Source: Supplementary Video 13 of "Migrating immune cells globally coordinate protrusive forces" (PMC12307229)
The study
The authors film mature mouse dendritic cells, grown from immortalized blood progenitors, moving towards the chemokine CCL19 through gels and microfabricated spaces, and test how actin is organised. DOCK8 is an exchange factor that acts on the small GTPase Cdc42, a regulator of actin.

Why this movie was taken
To compare wild-type (WT) cells with cells lacking DOCK8 (Dock8-/-) in surroundings of different geometry. After a title card there are four parts. 1: low-magnification (x10) brightfield, 1.7 mg/ml collagen, WT left, Dock8-/- right. 2: x40 brightfield, same collagen, WT left, two Dock8-/- examples middle and right. 3: mazes of pillars in the silicone PDMS, WT left, two Dock8-/- examples middle and right; LifeAct-eGFP (actin) is black, Hoechst (nucleus) blue. 4: brightfield of straight PDMS channels, WT top, Dock8-/- bottom, Hoechst blue, scale bar 20 µm. Collagen movies were taken every 30 or 60 s, maze movies every 30 s. The last frame of part 4 reads 115 min.

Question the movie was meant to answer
How do the movement and shape of dendritic cells with and without DOCK8 compare in each of these surroundings?

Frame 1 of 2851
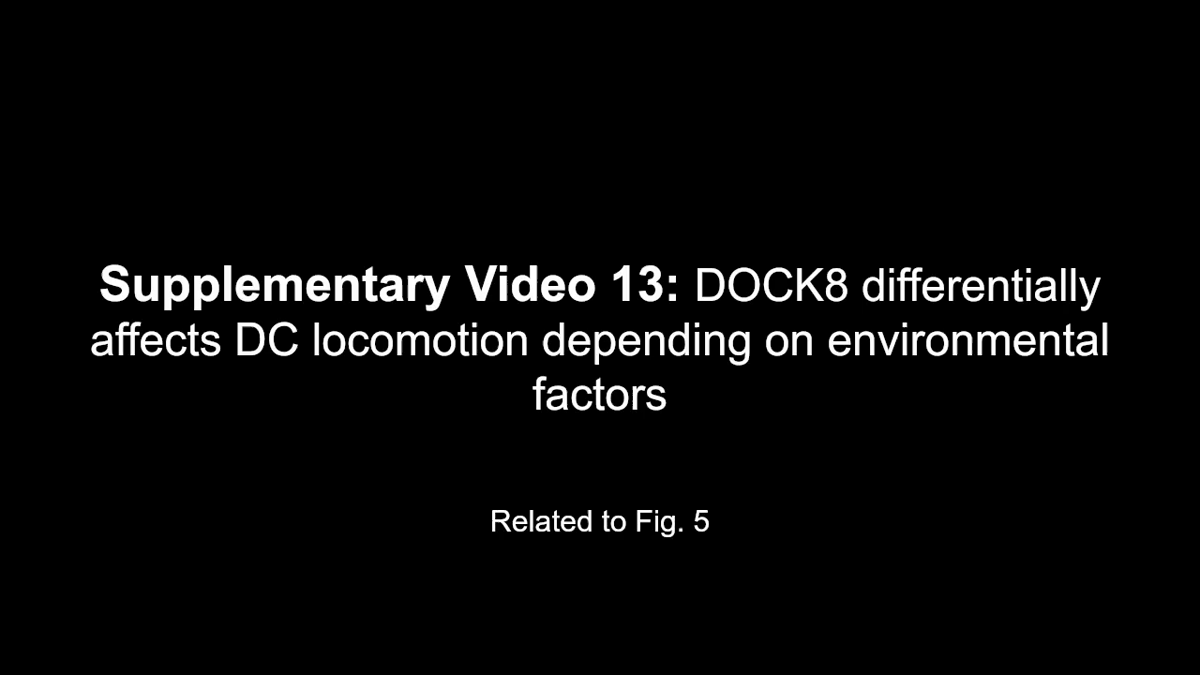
Mature dendritic cells are the immune system's couriers: after taking up antigen they use the receptor CCR7 to follow CCL19 and its relative CCL21 towards lymph nodes. In other work, they move in an amoeboid way, with actin polymerisation pushing out the front, actomyosin contraction squeezing the rear, and little need for strong adhesion. The nucleus, the bulkiest and stiffest organelle, must be worked through each narrow gap. DOCK8 loads Cdc42 with GTP, and active Cdc42 can drive WASp and Arp2/3 to build branched actin. Earlier studies found that leukocytes lacking DOCK8 can still crawl but become overstretched and may break apart in dense, confining matrix, which suggests that DOCK8 helps to keep the cell coherent.

The experiment varies the geometry. Collagen and pillar mazes offer a cell several competing paths, so protrusions must be chosen and withdrawn, whereas a straight channel offers one track. If DOCK8 mainly coordinates competing protrusions, its loss should matter most where paths branch; if it powers locomotion itself, straight channels should suffer too.

No cells are visible yet: the frame is a title card, which says that DOCK8's effect depends on the environment but gives no evidence about movement or shape.

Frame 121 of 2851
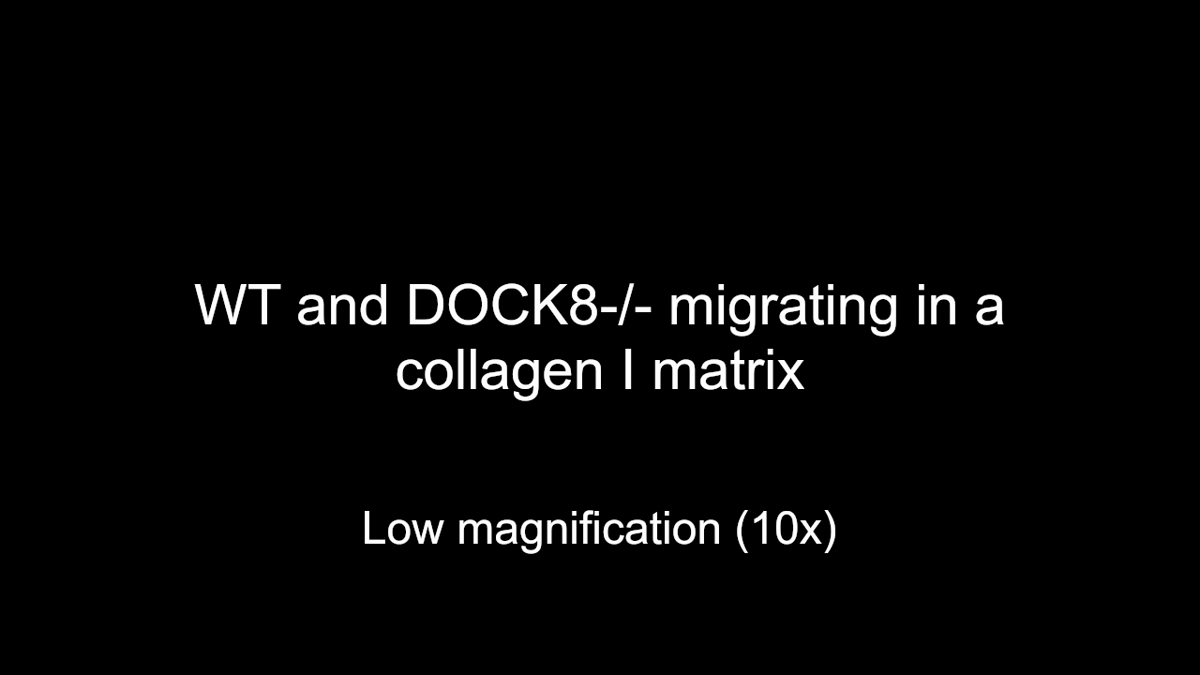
No cells are in view yet: a second title card introduces the first test, wild-type and Dock8-/- dendritic cells migrating through collagen I at low magnification, so neither genotype has shown anything about movement or shape.

The gel sets the cells a particular problem. Collagen I polymerises into a fibre mesh with irregular pores, and at 1.7 mg/ml many gaps are known to be only a few micrometres wide, narrower than a relaxed dendritic cell body. In other work, dendritic cells cross such gels without needing integrins or digesting the fibres, by probing several pores, committing to one and drawing the nucleus and rear through. At x10, the useful readouts will be population ones: how far and how directly cells advance towards CCL19, and whether bodies stay compact or become drawn out. Brightfield cannot show actin or Cdc42 activity, so any molecular cause will have to be inferred.

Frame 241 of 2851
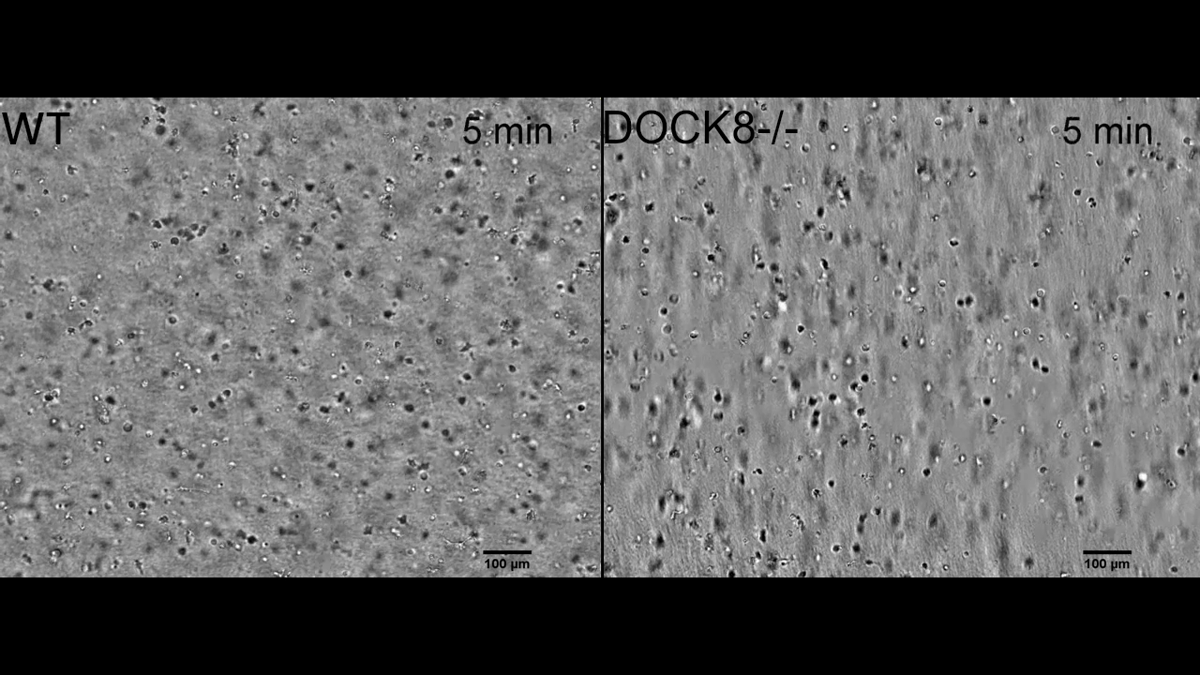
Both populations of dendritic cells start out dispersed through the gel and mostly compact: at 5 min, the in-focus wild-type and Dock8-/- bodies are roundish and about 10-15 µm across, with few obvious long extensions at this magnification. Blurred bodies lie above or below the focal plane, so the cells occupy a three-dimensional mesh and must thread its pores to move. The vertical smears in the Dock8-/- field run through the background as well, so they should not be taken for stretched cells.

Rounded shapes this early probably mean that many cells have not yet polarised, perhaps because the CCL19 gradient is still building by diffusion; small protrusions could also be missed at x10. The similar starting shapes suggest that losing DOCK8 does not by itself leave cells grossly elongated before they have travelled far. This single time point gives no speed or direction for either genotype.

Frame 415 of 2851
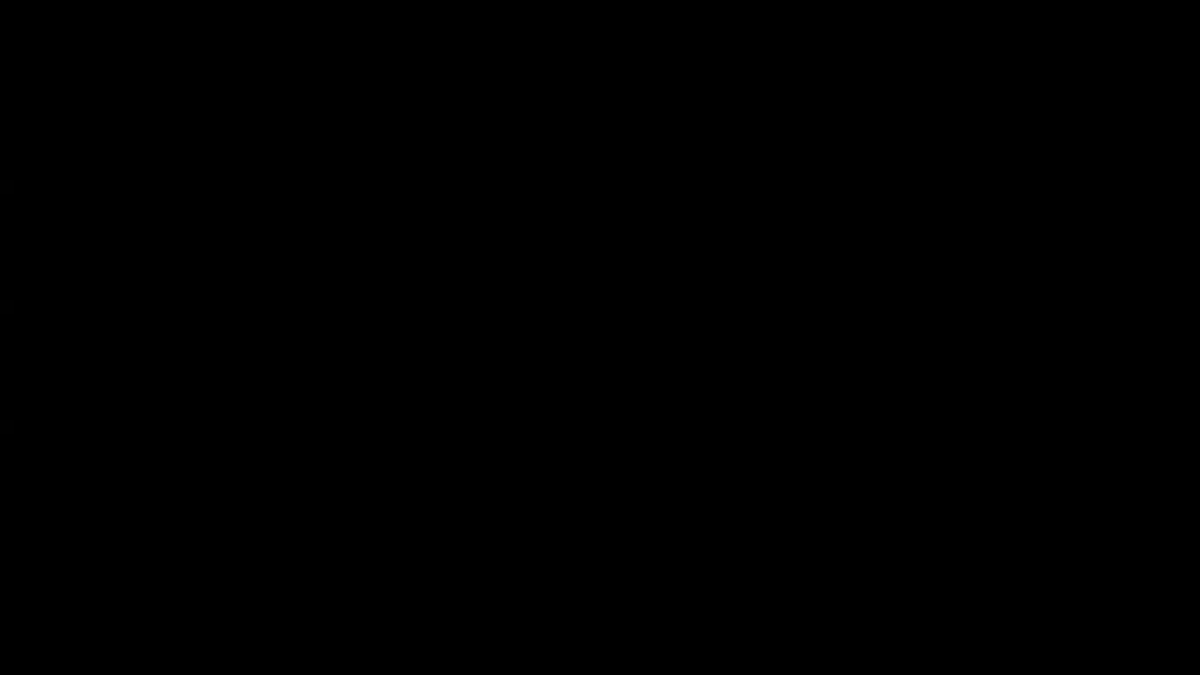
Wild-type dendritic cells advance through the gel as a population, whereas Dock8-/- cells make less headway. After about the first hour, the wild-type field shifts steadily along one axis, by about 15 µm every 10 min (roughly 1.5 µm/min net), probably up the CCL19 gradient. Bright specks that never move stay in place, so the gel itself is not drifting. Over the same intervals most of the mutant pattern hardly moves and the bias in that direction is weaker, although the smeared background there blurs the comparison. Protrusion has therefore begun in both genotypes, but the mutants turn it into less forward progress.

Shape separates the genotypes less clearly. From 65 to 90 min a few mutant cells form thin, drawn-out or forked profiles spanning very roughly 100 µm, but some wild-type cells also look thin and long by 70-90 min, and touching neighbours could mimic one long cell.

Arms extended into different pores probably compete until contraction retracts the losers. Without DOCK8, weaker Cdc42-driven actin control may let several persist and slow the body, but brightfield cannot test this. The x40 view should show whether single mutant cells really branch or break.

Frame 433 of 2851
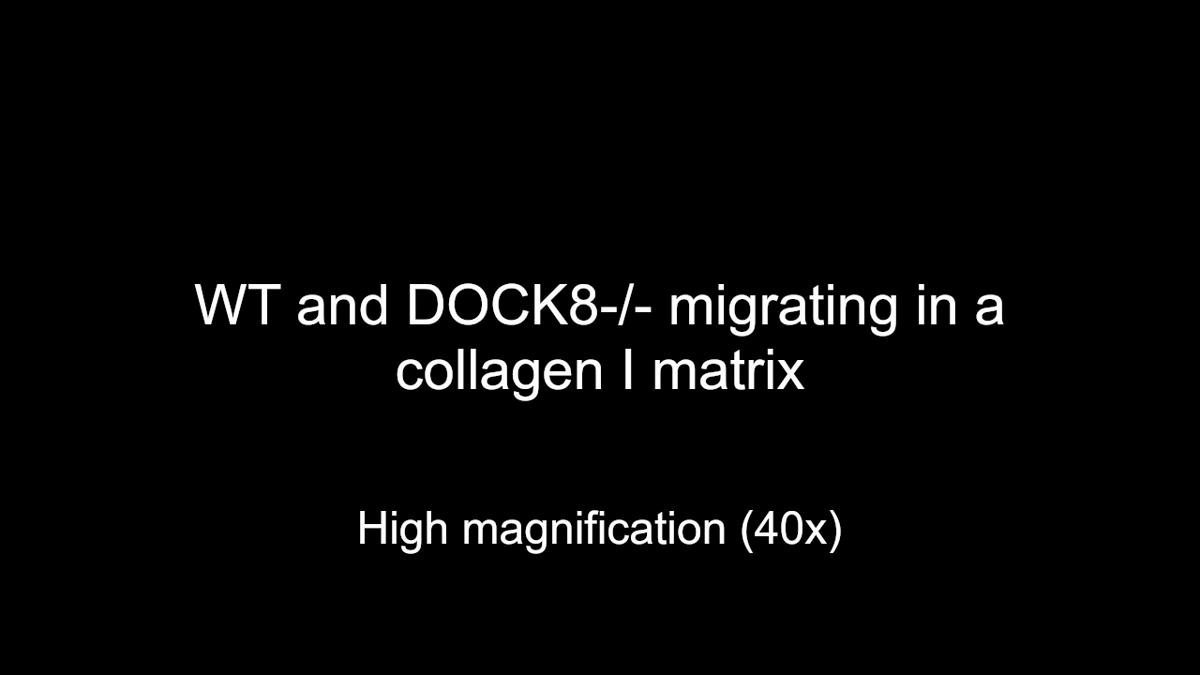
No cells are in view: a title card opens the second test, wild-type and Dock8-/- dendritic cells in collagen I again but at x40, so neither genotype has done anything new that can be judged.

The closer view bears on the question left open at x10, whether the long, forked mutant profiles are single cells. If one Dock8-/- cell holds several arms in different pores while its body stalls between them, the likely fault is in choosing and retracting protrusions. If one front keeps advancing while the rear lags and the link between them thins, the fault is more probably in keeping front and back mechanically coupled. A wild-type cell should extend side arms too, so how long they last and whether the body recovers a compact shape will tell more than whether they form. With only one or two cells per genotype, this part can illustrate behaviour but not its frequency.

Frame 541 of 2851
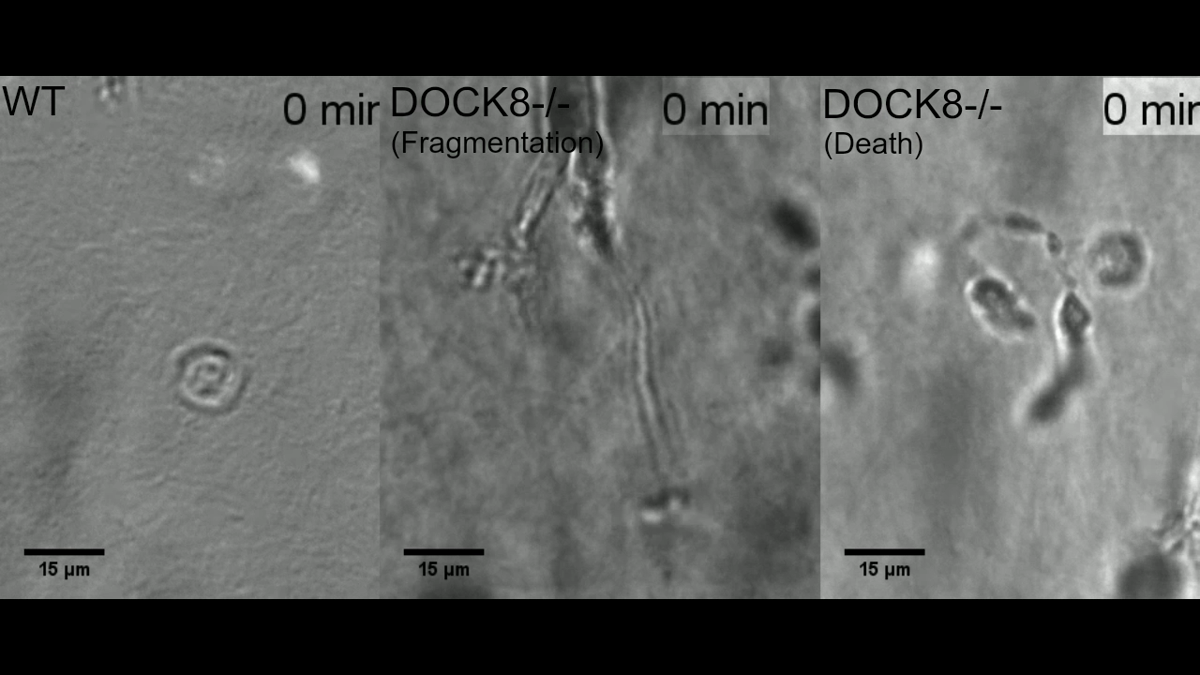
At x40, single Dock8-/- cells now appear to hold long, thin extensions, supporting the idea that at least some drawn-out profiles at x10 were not just touching neighbours. In the clip labelled fragmentation, a thick granular region connects to a shorter side arm with a lobed end and a slender process about 45 µm long, also tipped by a small swelling. Material in both ends with little in between suggests that two fronts have advanced without one being withdrawn.

In the clip labelled death, a body trails a strand of beads joined by very thin links. Membrane tubes under tension are known to pearl this way when the cortex supports them poorly, so weak central actin is a plausible cause, though early degeneration could look similar.

The wild-type cell is round, about 13 µm across, and probably unpolarised. Each clip's zero may mark a different stage, so this is not a matched comparison; neither breakage nor death has yet been seen.

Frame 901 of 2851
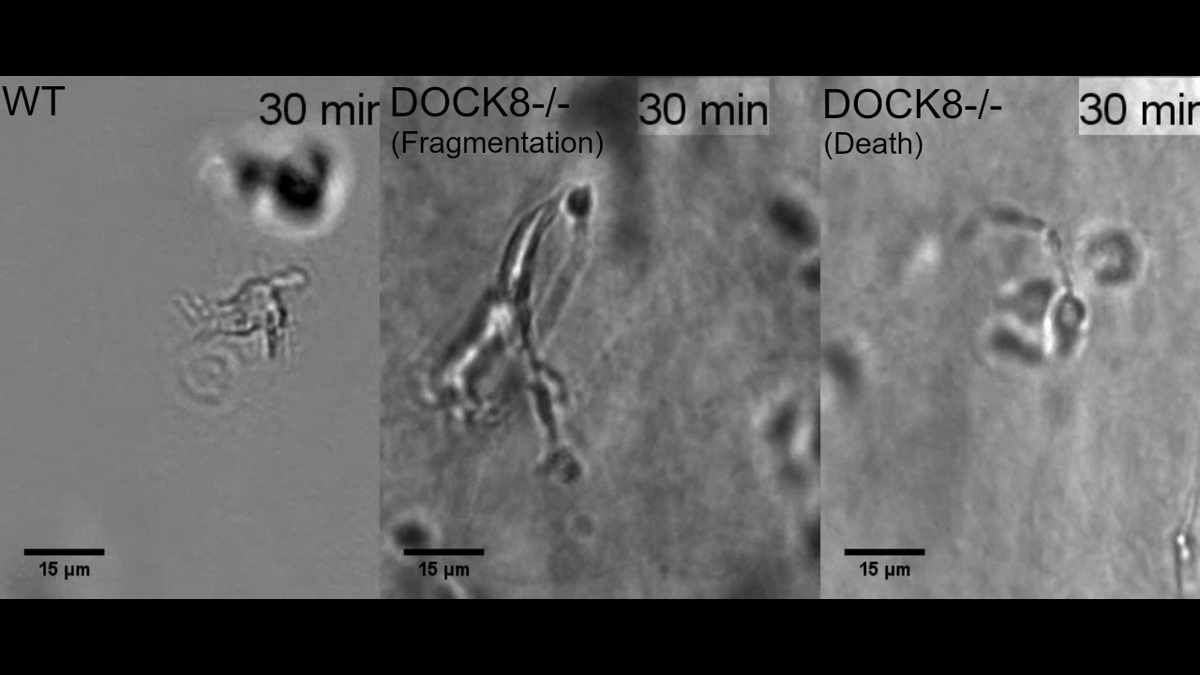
The Dock8-/- cell labelled fragmentation breaks in two. Its body bends sharply, probably around collagen, and pushes new arms down one side, while the long process on the other side stretches beyond 70 µm as its tip crawls out of view. At about 8 min, within half a minute, that process parts: a beaded stump about 35 µm long stays on the cell and recoils to the bend by 10-11 min, as expected of a membrane tube under tension with too little cortical support. An unattached rod with a forked tip, about 30 µm long by 13 min, then appears on the same path and keeps reshaping for some 10 min. It is probably the lost end, still crawling, although a passing neighbour is possible. The main cell survives, and its lower ends keep extending, including a hair-thin process that is thrown out and withdrawn between 11 and 23 min.

The wild-type cell that matters here resolves its competing arms: it crawls into view and covers roughly 50 µm in 25 min, splaying arms at 15 min, gathering into a compact body by 20-25 min and branching again at 30 min. The round cell I described earlier hardly moves, so it was a poor reference.

The death-labelled cell barely advances and neither retracts nor snaps its beaded tether; death is not yet evident.

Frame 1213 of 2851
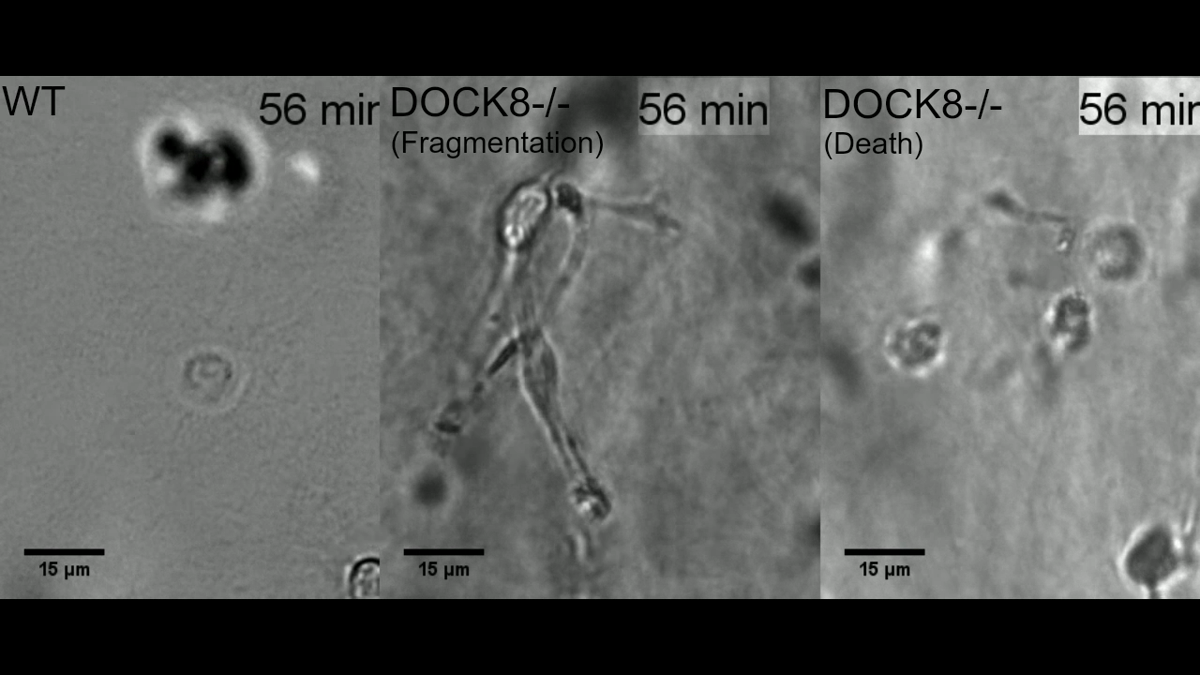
The wild-type cell keeps choosing one path. It withdraws its 30 min arms into a compact body by 34 min, narrows into two linked lobes at 39 min, probably squeezing the nucleus through a pore, then rejoins and leaves the field, covering about 55 µm in 26 min.

The fragmentation-labelled Dock8-/- cell instead keeps starting new arms and losing hold of them. From 35 min it sends a side process out from the limb junction; this reaches about 30 µm by 45 min, but a minute later only a short stump and a separate, forked tip can be seen. The tip moves on and reshapes until about 56 min, probably as another shed piece, although an out-of-focus link is possible. From 48 min the granular contents move back to the upper bend, which sprouts a process by 53 min, forked and about 20 µm long by 56 min. The lower limb persists, while the left arm thins into dark shreds. Protrusion and contraction evidently still work, but not as one coordinated unit.

In the death-labelled cell, the body's surface turns rough and granular at about 46-47 min, while the tether can still be traced. The link is lost at about 48-50 min, stranding the beads, and the body then rounds. Degeneration therefore seems to begin before the break, although tension could have caused both.

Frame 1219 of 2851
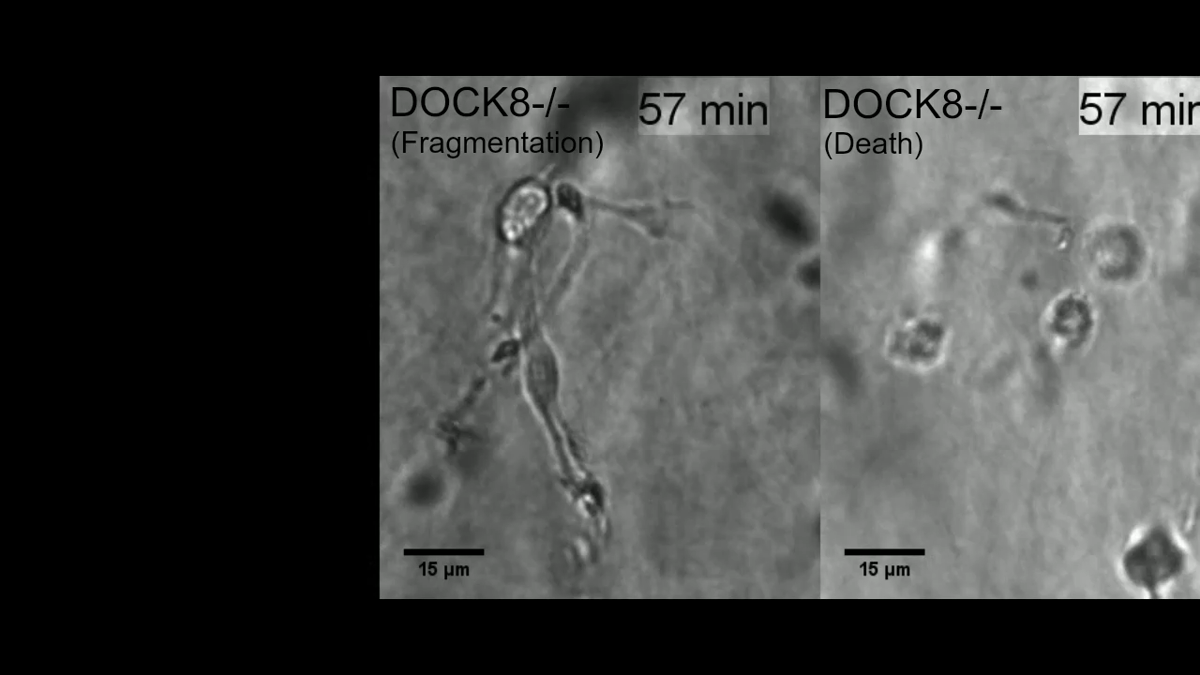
The Dock8-/- cell labelled fragmentation is probably shedding its left arm. Within a minute, the dark band that ran from the arm into the limb junction gathers into a clump beside the junction, leaving a thin, broken-looking strand beyond it, and the compact tip becomes ragged. A stretched membrane tube with little cortical support could bead and part this way, although a thin link may lie out of focus, so separation is not proven. The lower limb still has lobes at its tip and the forked upper process persists, so neither main end has given way to the other. If this is breakage, it is local: the granular body at the upper bend keeps its shape.

The death-labelled cell stays rounded, and its stranded piece hardly changes, giving no sign of reconnection or renewed crawling. The wild-type clip has simply ended, so its blank panel says nothing about cell loss.

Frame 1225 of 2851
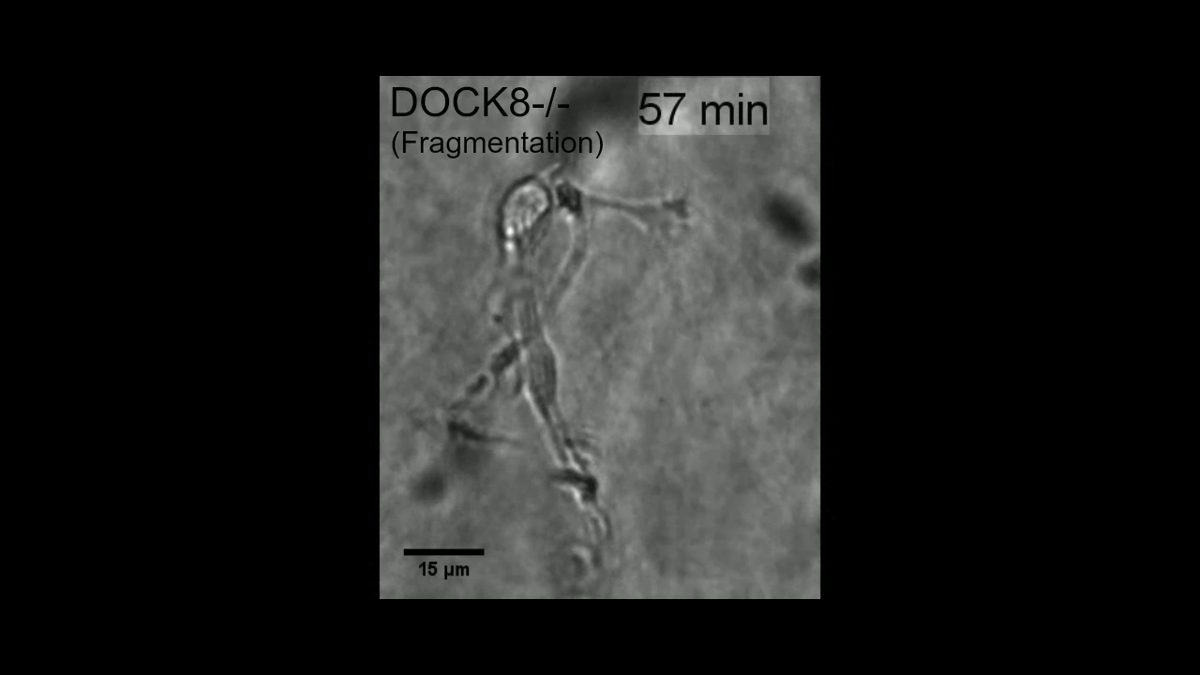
The Dock8-/- cell labelled fragmentation is still remodelling its far ends separately, and its left arm looks less clearly severed than I suggested. The dark clump beside the junction has spread back out into a chain of beads reaching towards the tip, so the arm may still be joined by thin links, and my reading of imminent shedding was premature. The arm's tip has also put out a new dark side process about 10 µm long, pointing towards the lower limb. That tip therefore probably keeps working actin whether or not it is still attached; in other work, leukocyte fragments without a nucleus can crawl.

At the same time the lower limb forms a short crosswise process near its end, and the upper process thickens at its forked tip. The granular body stays at the upper bend, so no end has yet won over the others.

The death-labelled clip has ended with the cell rounded and its strand detached; its disappearance is not lysis.

